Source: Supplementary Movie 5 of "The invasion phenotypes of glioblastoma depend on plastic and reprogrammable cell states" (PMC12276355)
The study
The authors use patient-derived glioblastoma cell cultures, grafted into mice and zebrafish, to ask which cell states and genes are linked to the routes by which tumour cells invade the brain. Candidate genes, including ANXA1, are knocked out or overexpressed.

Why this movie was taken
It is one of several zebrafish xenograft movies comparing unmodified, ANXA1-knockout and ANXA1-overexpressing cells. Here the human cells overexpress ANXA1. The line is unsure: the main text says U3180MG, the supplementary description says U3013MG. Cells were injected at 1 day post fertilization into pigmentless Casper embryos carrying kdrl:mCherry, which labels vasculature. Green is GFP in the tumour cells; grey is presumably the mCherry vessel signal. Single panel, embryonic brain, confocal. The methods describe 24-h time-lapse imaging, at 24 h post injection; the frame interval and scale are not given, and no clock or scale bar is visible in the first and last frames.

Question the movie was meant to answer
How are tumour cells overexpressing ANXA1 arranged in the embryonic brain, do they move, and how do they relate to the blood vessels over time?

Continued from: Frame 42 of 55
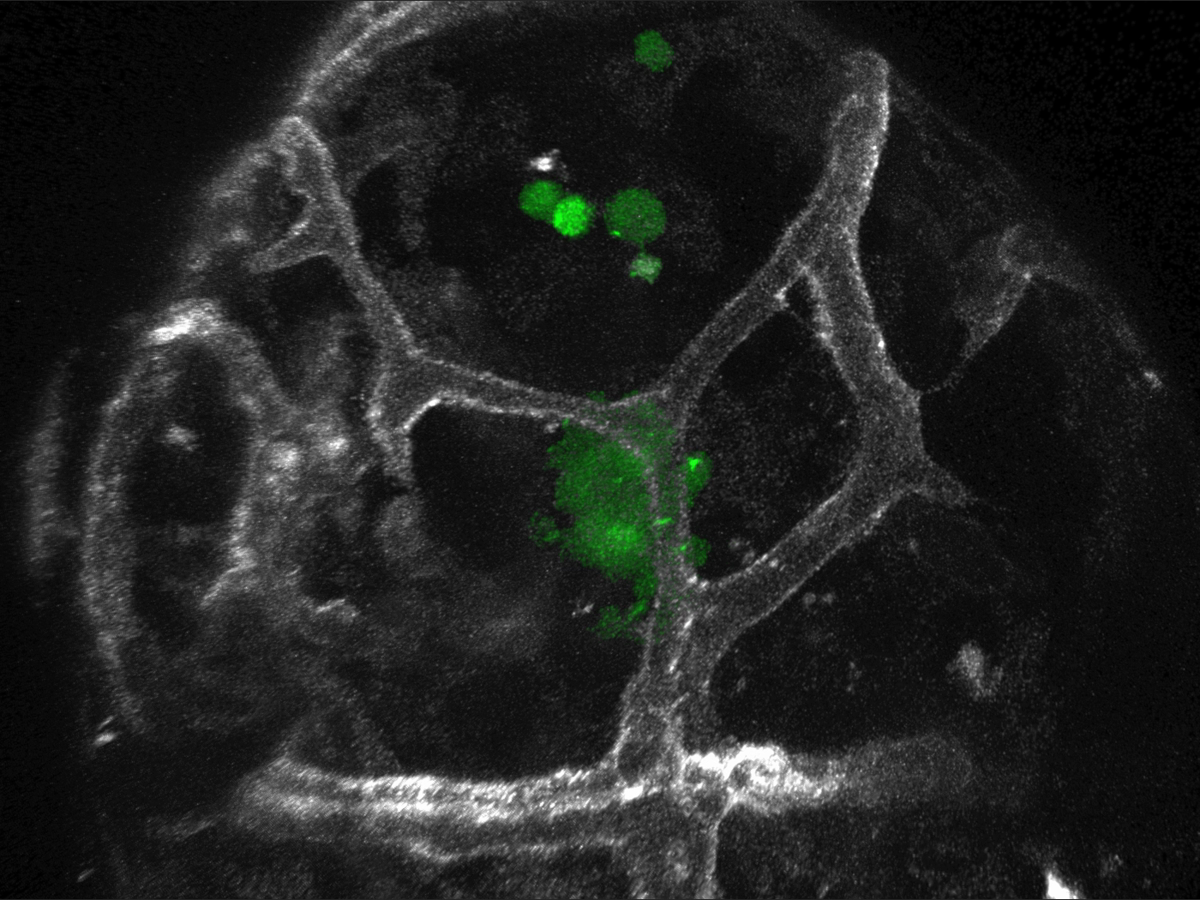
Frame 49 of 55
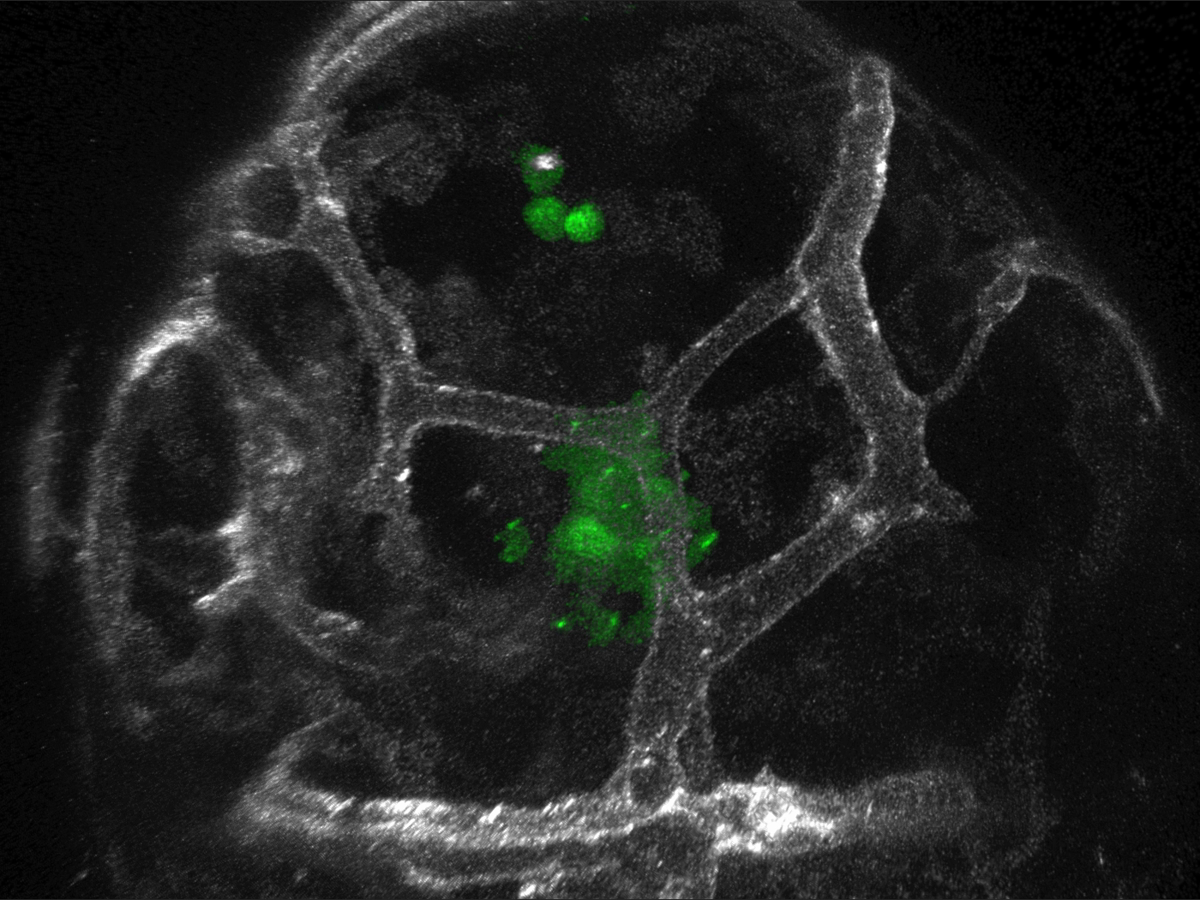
The graft's core holds to the vessel angle but shifts toward the midline vessel. A ragged group of cells builds up at the core's base beside that vessel, and GFP signal over the vessel itself increases. A rounded lobe on its far side grows, then shrinks to a thin strip. A small GFP-positive cell or clump also stands apart across a dark gap on the core's other side, where the earlier outlier had dwindled. Cells may be adhering to or slipping around the vessel, but no elongated crawling cell appears, and overlap could reflect depth.

In the vessel-poor space, the largest cell drifts toward the crossing vessel with the granular body attached. It is replaced for one step by the granular body and a few flecks, returns round and without an obvious companion, then shrinks and is lost. Death with engulfment is possible, but its brief absence and return show that it also moves in and out of depth. The pair persists; a new round cell joins it, overlapping a bright, immobile spot that has been there since the start and is unlikely to be a patrolling cell. A ragged mCherry-channel body travels to the oblique branch, as a macrophage might.

My pruning interpretation now looks less likely: the lateral vein's thread-like branch thickens into a continuous, slender link to a clearer peripheral vessel, favouring a stabilising connection, although flow is not shown.

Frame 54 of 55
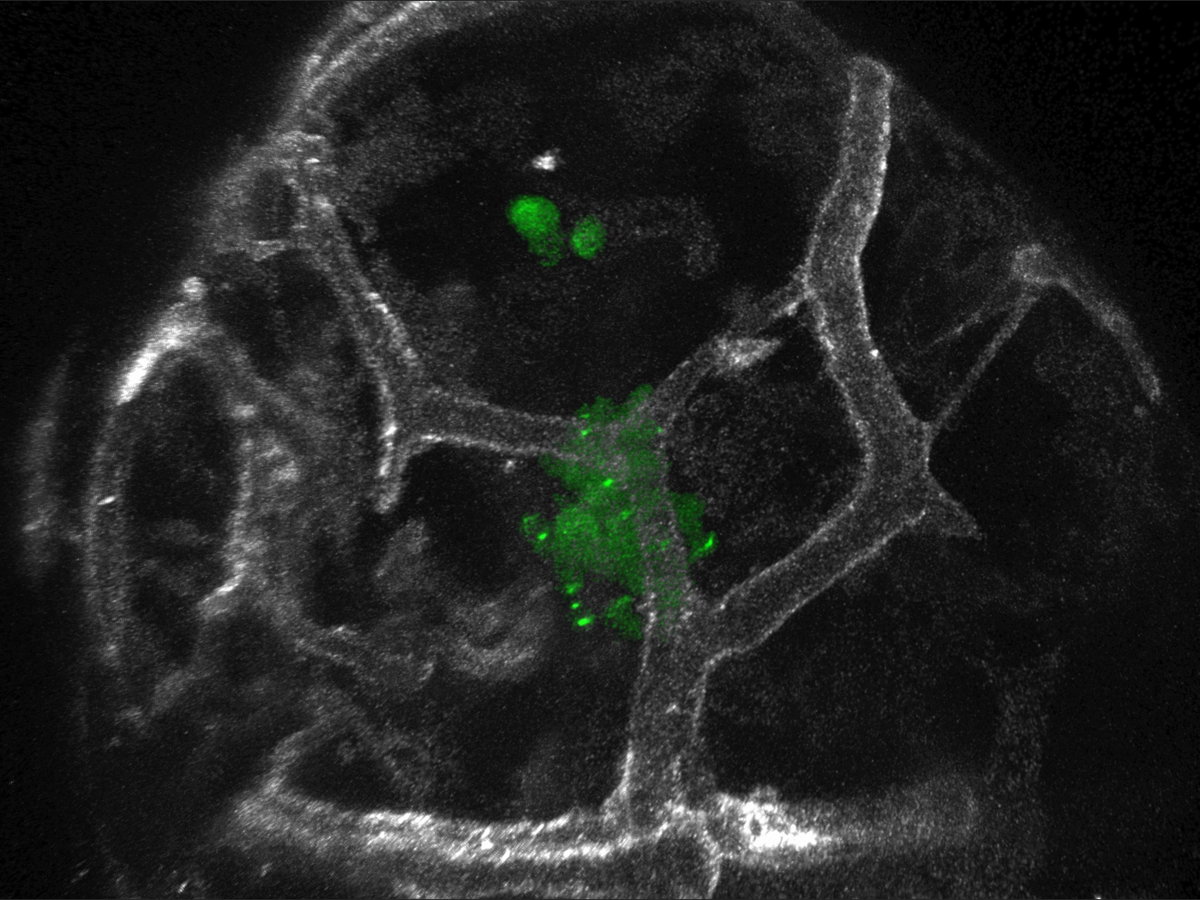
The core stays anchored around the vessel junction, its edges advancing and retreating. Cells on the far side of the midline vessel bulge toward the oblique branch, then draw back into a compact lobe. A basal group reaches down beside the midline vessel, narrows to a droplet-like tail, then shrinks to a patch, and the small outlier across the dark gap meets the core edge again. None of this becomes sustained vessel-guided invasion; weak contacts or depth changes could explain it. Inside the core, the brightest cell condenses to a small, intense body and is gone only at the last step. Condensation followed by loss would fit death, but one step cannot exclude a dropout.

In the vessel-poor space, the granular body reappears once with a ragged, faint GFP patch, then only a dim trace in the mCherry channel remains. This fits a tumour cell breaking up beside a phagocyte, or both sinking. The cell over the immobile bright spot disappears, which says nothing about digestion because the spot has stayed put throughout. The pair persists, and a small, fainter cell appears beside it late on.

The macrophage-like body leaves the oblique branch, crosses the avascular gap and flattens against the branch nearer that space. Such travel supports a motile phagocyte. The lateral vein's link persists but thins and straightens, with a second fine strand alongside, so its stabilisation is less certain than I suggested.

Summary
Human glioblastoma cells stay together here mainly as a cohesive core around a vessel junction while the embryo builds its brain vasculature. The frame interval is not given; if the 54 distinct frames span the described 24 hours, each step is roughly 27 minutes. At frame 1 the graft forms two lobes beside a crossing vessel. By frame 9 GFP-positive cells border the midline vessel on both sides, and one cell has settled against the oblique branch, where it remains, with brief dropouts, until frame 27. The lobe beyond the crossing vessel loosens into rounded cells from about frame 12 and has almost gone by frame 29, partly as the imaged depth changes. A few rounded cells persist in a vessel-poor space, perhaps a ventricle. The core loosens around frame 36, merges again by 42, and still surrounds the vessel junction at 54. Meanwhile, a lateral vein extends a branch that reaches peripheral vasculature. Ragged, mobile bodies, probably phagocytes, move near tumour cells and vessels. GFP-positive area falls by more than half, through death, clearance, dimming or loss from the imaged depth.

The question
The movie answers partly. Cells overexpressing ANXA1 are arranged mainly as a cohesive core around a vessel junction (frames 9, 29, 42 and 54), plus rounded cells away from vessels (29, 42 and 54). They change position mostly by local rearrangement and detachment: the brightest detached cell typically moves less than a quarter of its diameter per step between frames 16 and 51, which argues against free drift in moving fluid. The core's vessel association lasts throughout, and the cell on the oblique branch stays about a third of the movie (frames 9–27). I saw no elongated cell crawling steadily along endothelium. Overlap may reflect depth, so contact and perivascular position are unproven, and one-step disappearances (frames 13, 25, 27 and 46) limit tracking. In the companion movies of unmodified and ANXA1-knockout cells, most cells are also rounded and near vessels, and GFP-positive area also falls, so these traits cannot be credited to ANXA1. One unmodified cell there becomes branched, which none does here, but single embryos cannot show an effect.

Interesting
1. The core persists at the vessel junction while the lobe facing the vessel-poor space is lost (frames 9–29). Perivascular matrix may anchor cells or support survival. Deeper vessels dim abruptly at frame 25, so some of the loss is probably optical. Confidence in the differing fates is low to moderate, in the cause low. Tracking cells in full z-stacks with labelled laminin and a ventricular dye, then blocking integrins, would test this.

2. A large tumour cell keeps a granular, dual-signal body beside it in most frames from 28 to 46, then shrinks and is lost, with one ragged reappearance at frame 50. Microglia or macrophages may remove tumour cells; ANXA1 promotes clearance of dying cells by mouse microglia (PMC6607409). Against this, zebrafish microglia contacted but did not engulf two other glioblastoma lines (PMC5124743), and the body could be a fragment of the cell. Confidence in phagocytosis is low. An mpeg1 reporter, a death sensor and macrophage depletion would test it.

3. The lateral vein's branch reaches peripheral vasculature, thins to a thread (frame 42), thickens by 49, then becomes slender again (54). It may be a connection being stabilised or pruned; in zebrafish midbrain, pruning begins with gradual thinning and mostly occurs before 4 days (PMC3419171). Confidence in remodelling is moderate, in its outcome low. Labelled endothelial nuclei, tracer perfusion and graft-free siblings would test whether it carries flow and whether the tumour matters.

